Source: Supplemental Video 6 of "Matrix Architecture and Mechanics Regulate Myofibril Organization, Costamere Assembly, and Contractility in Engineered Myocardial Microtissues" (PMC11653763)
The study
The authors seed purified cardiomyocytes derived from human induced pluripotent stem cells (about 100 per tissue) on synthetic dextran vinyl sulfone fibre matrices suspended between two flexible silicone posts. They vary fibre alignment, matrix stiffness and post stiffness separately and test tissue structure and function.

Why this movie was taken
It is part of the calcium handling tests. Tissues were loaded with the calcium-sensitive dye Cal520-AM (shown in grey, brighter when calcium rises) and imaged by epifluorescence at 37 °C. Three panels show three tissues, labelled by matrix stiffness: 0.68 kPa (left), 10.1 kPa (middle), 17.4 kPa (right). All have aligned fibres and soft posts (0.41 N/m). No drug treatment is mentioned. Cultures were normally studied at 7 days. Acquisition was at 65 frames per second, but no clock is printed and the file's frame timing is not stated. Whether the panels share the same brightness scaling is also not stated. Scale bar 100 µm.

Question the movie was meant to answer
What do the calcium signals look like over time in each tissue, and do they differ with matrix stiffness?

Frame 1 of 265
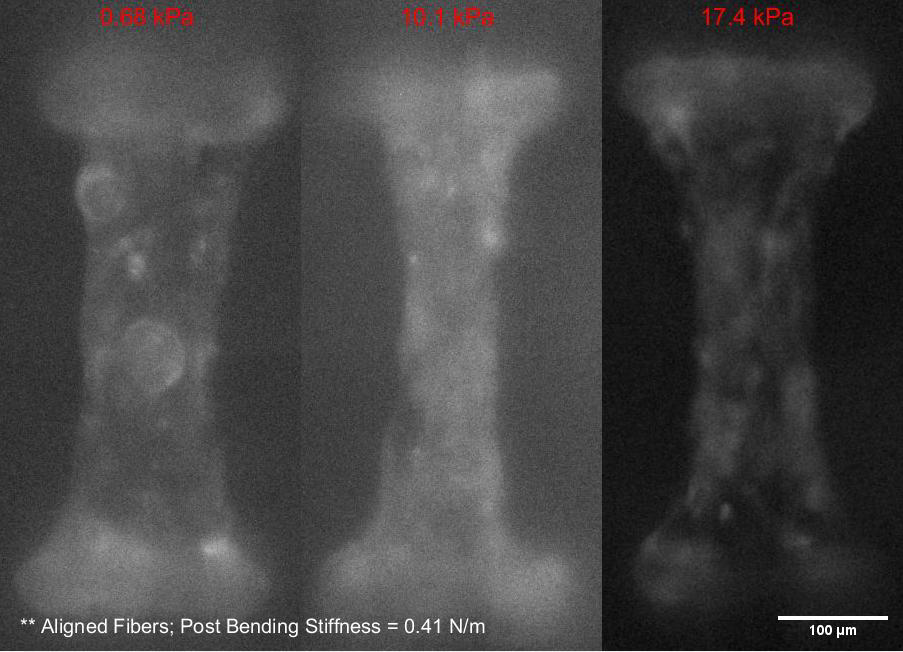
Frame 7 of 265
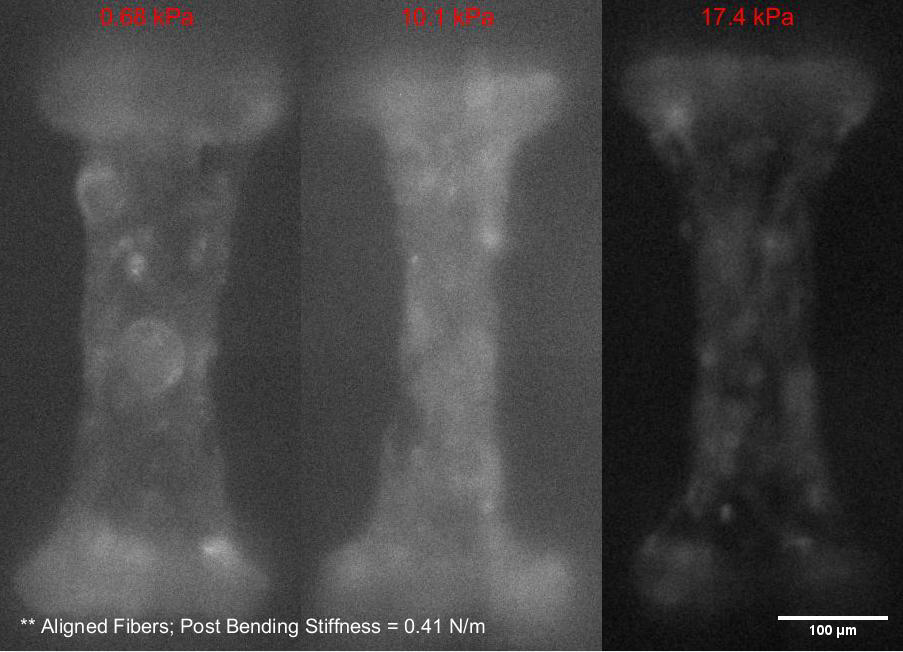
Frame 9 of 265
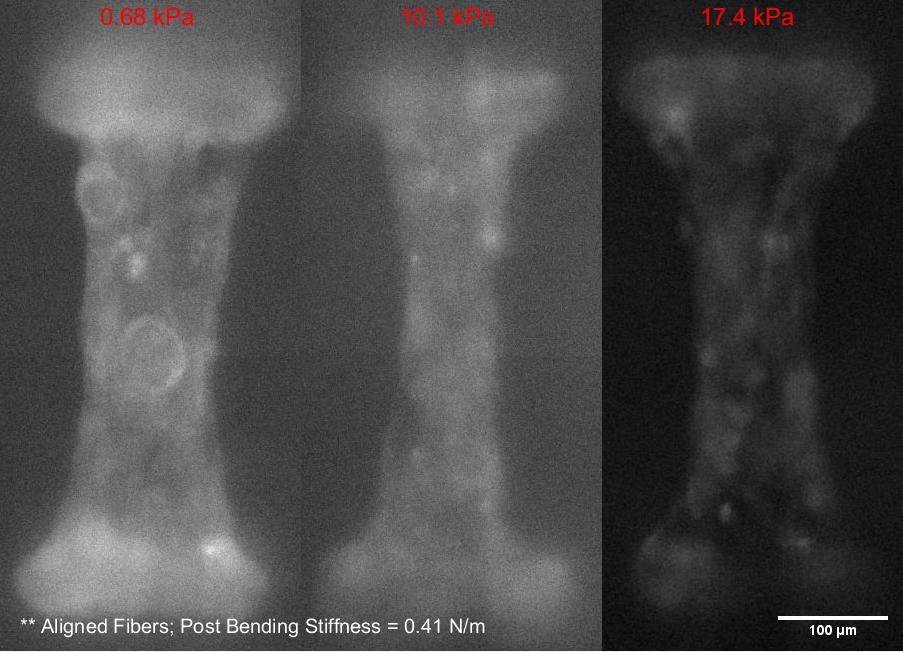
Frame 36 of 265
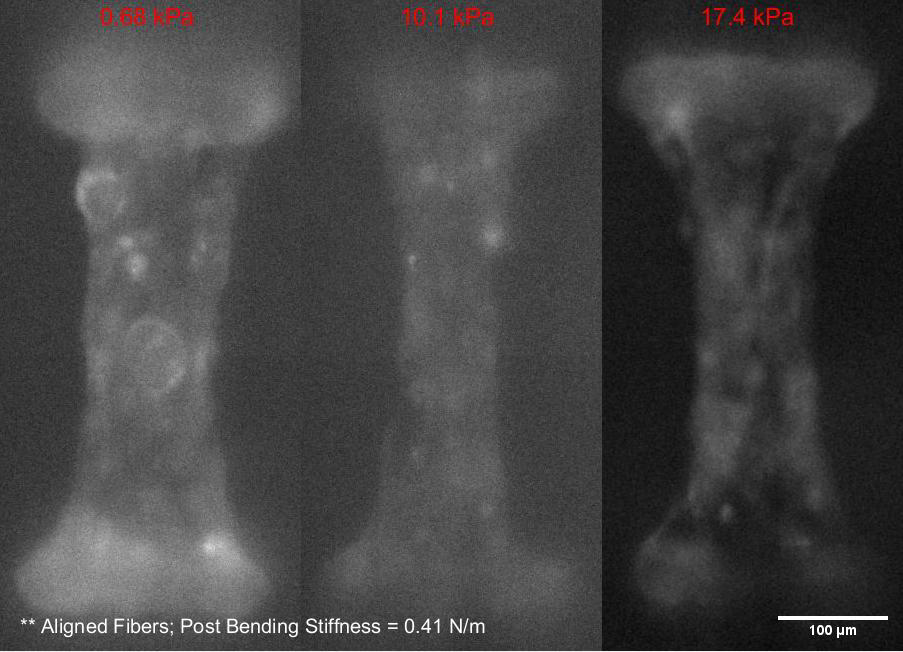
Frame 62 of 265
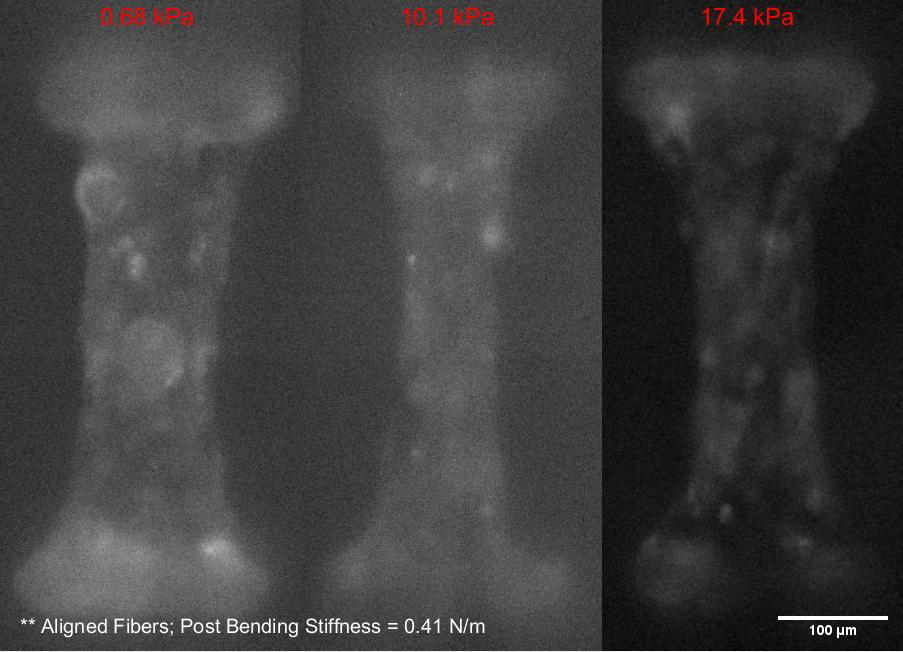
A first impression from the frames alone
One time-scale factor nearly links the three tissues: interval, calcium duration and shortening lag shrink in proportion. Seen: upstroke intervals are about 80, 73 and 52 frames from softest to stiffest. Calcium stays above half its rise for about 24, 22 and 15-16 frames, and peak shortening lags the upstroke by about 18, 17 and 12 frames. Half-height duration is about 0.30 of the interval in every tissue, and the lag is about 0.22-0.23. Inference: stiffness need not alter calcium release, removal and pacemaking separately. One shared factor could stretch the whole cycle: rate-dependent action potential shortening, different temperature or maturation at recording, or different effective frame rates between panels. Time to peak calcium does not follow the same ratio (about 14 frames in the softest, about 4-7 in the 10.1 kPa tissue), which argues against a pure frame-rate artefact. With one tissue per stiffness, the constant fraction could be chance.

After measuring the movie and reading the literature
Slower-beating heart microtissues keep calcium raised for longer
In seven tiny engineered human heart tissues the calcium pulse lasted 27 to 33% of the time between beats, so slower tissues had longer pulses, but the one clearly early beat kept most of its length and not every step of the beat scaled, so one clock does not stretch everything.

The decisive test, pacing every tissue at one rate, is not in these files, so what follows concerns a correlation, not its cause.

The first reader's numbers are right. In the soft, middle and stiff tissues (one each) beats come every 80, 73 and 52.5 frames, and calcium stays above half its rise for 23.4, 21.2 and 15.2 frames, or 0.291, 0.291 and 0.290 of the interval. Peak shortening follows the upstroke by about 0.23 of the interval in all three. No frame is repeated. The choice of region moves the fraction between 0.284 and 0.298, so the third decimal should not be trusted.

One factor stretching the whole cycle is too strong. The rise takes 5.2, 2.8 and 2.7 frames, and the width of shortening about 15.6, 16.7 and 12.2, neither in proportion. Methods give 65 Hz, and Fig 3e's seconds axis agrees with the intervals, although its 10.1 kPa trace differs in shape and may be another tissue.

The other two calcium movies give four more tissues, all on soft matrix. In 7 of 7 the fraction lies between 0.27 and 0.33, and duration follows interval with r = 0.95 and log slope 1.12, bootstrap 0.87 to 1.47. The broad relation is seen; the exact match is not general. In brightfield, shortening width is not a fixed fraction (log slope 0.52, 7 tissues). One tissue given isoproterenol does keep its fraction, 0.239 to 0.230, but the drug acts on both quantities.

One early beat in Video S8 is the best within-tissue test. It comes after 44 frames instead of 67. Half-height duration falls about 5.6% and the fraction jumps from about 0.28 to 0.40. Decay tau fell more, about 25%, partly open to baseline bias. So half-height duration, in this single beat, was not set mainly by the preceding interval. My inference, untested, is a slow state of each tissue, through rate adaptation, maturation or ion-channel balance, that fixes both pace and duration.

The paper reports slower beating and greatest calcium width on soft aligned matrix with soft posts, and plots rate (Fig 3f) and width (Fig S8d, which could not be displayed) separately. I found no plot of one against the other in what I read. The kind of relation is known: repolarisation time rises with spontaneous interval in human stem-cell cardiomyocytes, the two are interdependent, and calcium duration falls with faster pacing in engineered tissue. What is left is a small new case, and a caution that the wider calcium pulse may not be independent of slow beating.

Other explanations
1. Different effective frame rates between panels (about 0.04).
For: would scale intervals and durations together.
Against: 10.1 and 17.4 kPa differ 1.39-fold in interval but have the same rise, 2.8 and 2.7 frames (the rise is short against the frame time). Methods state 65 Hz. At 65 Hz the intervals are about 1.24, 1.12 and 0.81 s, matching Fig 3e by eye. Caution: the 10.1 kPa trace in Fig 3e peaks late and is the tallest, unlike the movie, so it may not be the same tissue or region.

2. Temperature differences (about 0.06).
For: would change most kinetics together.
Against: unequal rise scaling; Methods say temperature was maintained, but there is no per-tissue record.

3. Immediate beat-to-beat restitution alone (about 0.07).
For: direction right; early-beat decay tau fell about 25%.
Against: D50 fell only about 5.6% for a 34% shorter interval. One beat only.

4. Direct, separate stiffness effects on pacing and calcium handling, with the constant fraction a coincidence (about 0.23).
For: n = 1 per stiffness; rise differs.
Against: the broad relation holds in 4 tissues on one soft matrix.
The exact 0.4% match has a nominal chance of 0.1% in a simulation of three draws from the seven-tissue scatter (0.6% for within 1%), but it was noticed first and tested after, and ROI error exceeds it. I treat it as luck.

5. Display or motion artefact: unlikely. Half-height times survive linear scaling and five ROIs agree. Nonlinear display or dye saturation was not excluded.

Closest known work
Nearest opened: PMC5140066. Spontaneous hiPSC-CM sheets; field-potential duration rises with interspike interval (slope 0.155, R2 0.39, n = 96; best exponent 0.47). Same: duration follows spontaneous interval between preparations. Differs: electrical duration, 2D, no matrix stiffness, shallower.
- PMC6733510 (opened): hiPSC-CM repolarisation and inter-beat interval mutually interdependent; correction can mislead. Differs: field potential, drugs, modelling.
- PMC13710728 (opened): human engineered heart tissue; calcium duration and tau fall as paced cycle length falls. Differs: paced, no stiffness variable, no constant fraction; dated 2026, later than the source.
- PMC11653763 (source, opened): rate and calcium width plotted separately.
- PMC6695920, PMC9676373, PMC13378479: not opened, listing only.
Left as new: only the near-1:1 calcium-duration-to-interval relation in 7 fibre microtissues and its weak immediate response in 1 early beat.

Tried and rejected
- Single factor for the whole cycle (frame rate or temperature): unlikely, because rise and shortening width do not scale.
- Immediate restitution as sole cause: disfavoured by 1 early beat's D50, but its decay tau fell about 25%, which speaks the other way.
- Shortening width as a constant fraction: fails. S2: 0.201 / 0.232 / 0.238; S3: 0.289 / 0.228 / 0.283; S9 before drug 0.239. Log slope 0.52, r = 0.67, n = 7.
- Isoproterenol, 1 tissue: interval 69.3 to 43.3, width 16.6 to 10.0 frames, fraction 0.239 to 0.230. Near-proportional, which favours the first reader's reading, but the drug acts on rate and relaxation together.
- S7 stiff-post tissue is the largest calcium outlier, 0.329.
- Not run or not possible: fixed-rate pacing, per-tissue temperature, timestamps, S8 shortening lag, Fig S8 group values. S7 motion too noisy. A first motion run gave no output and was repeated.

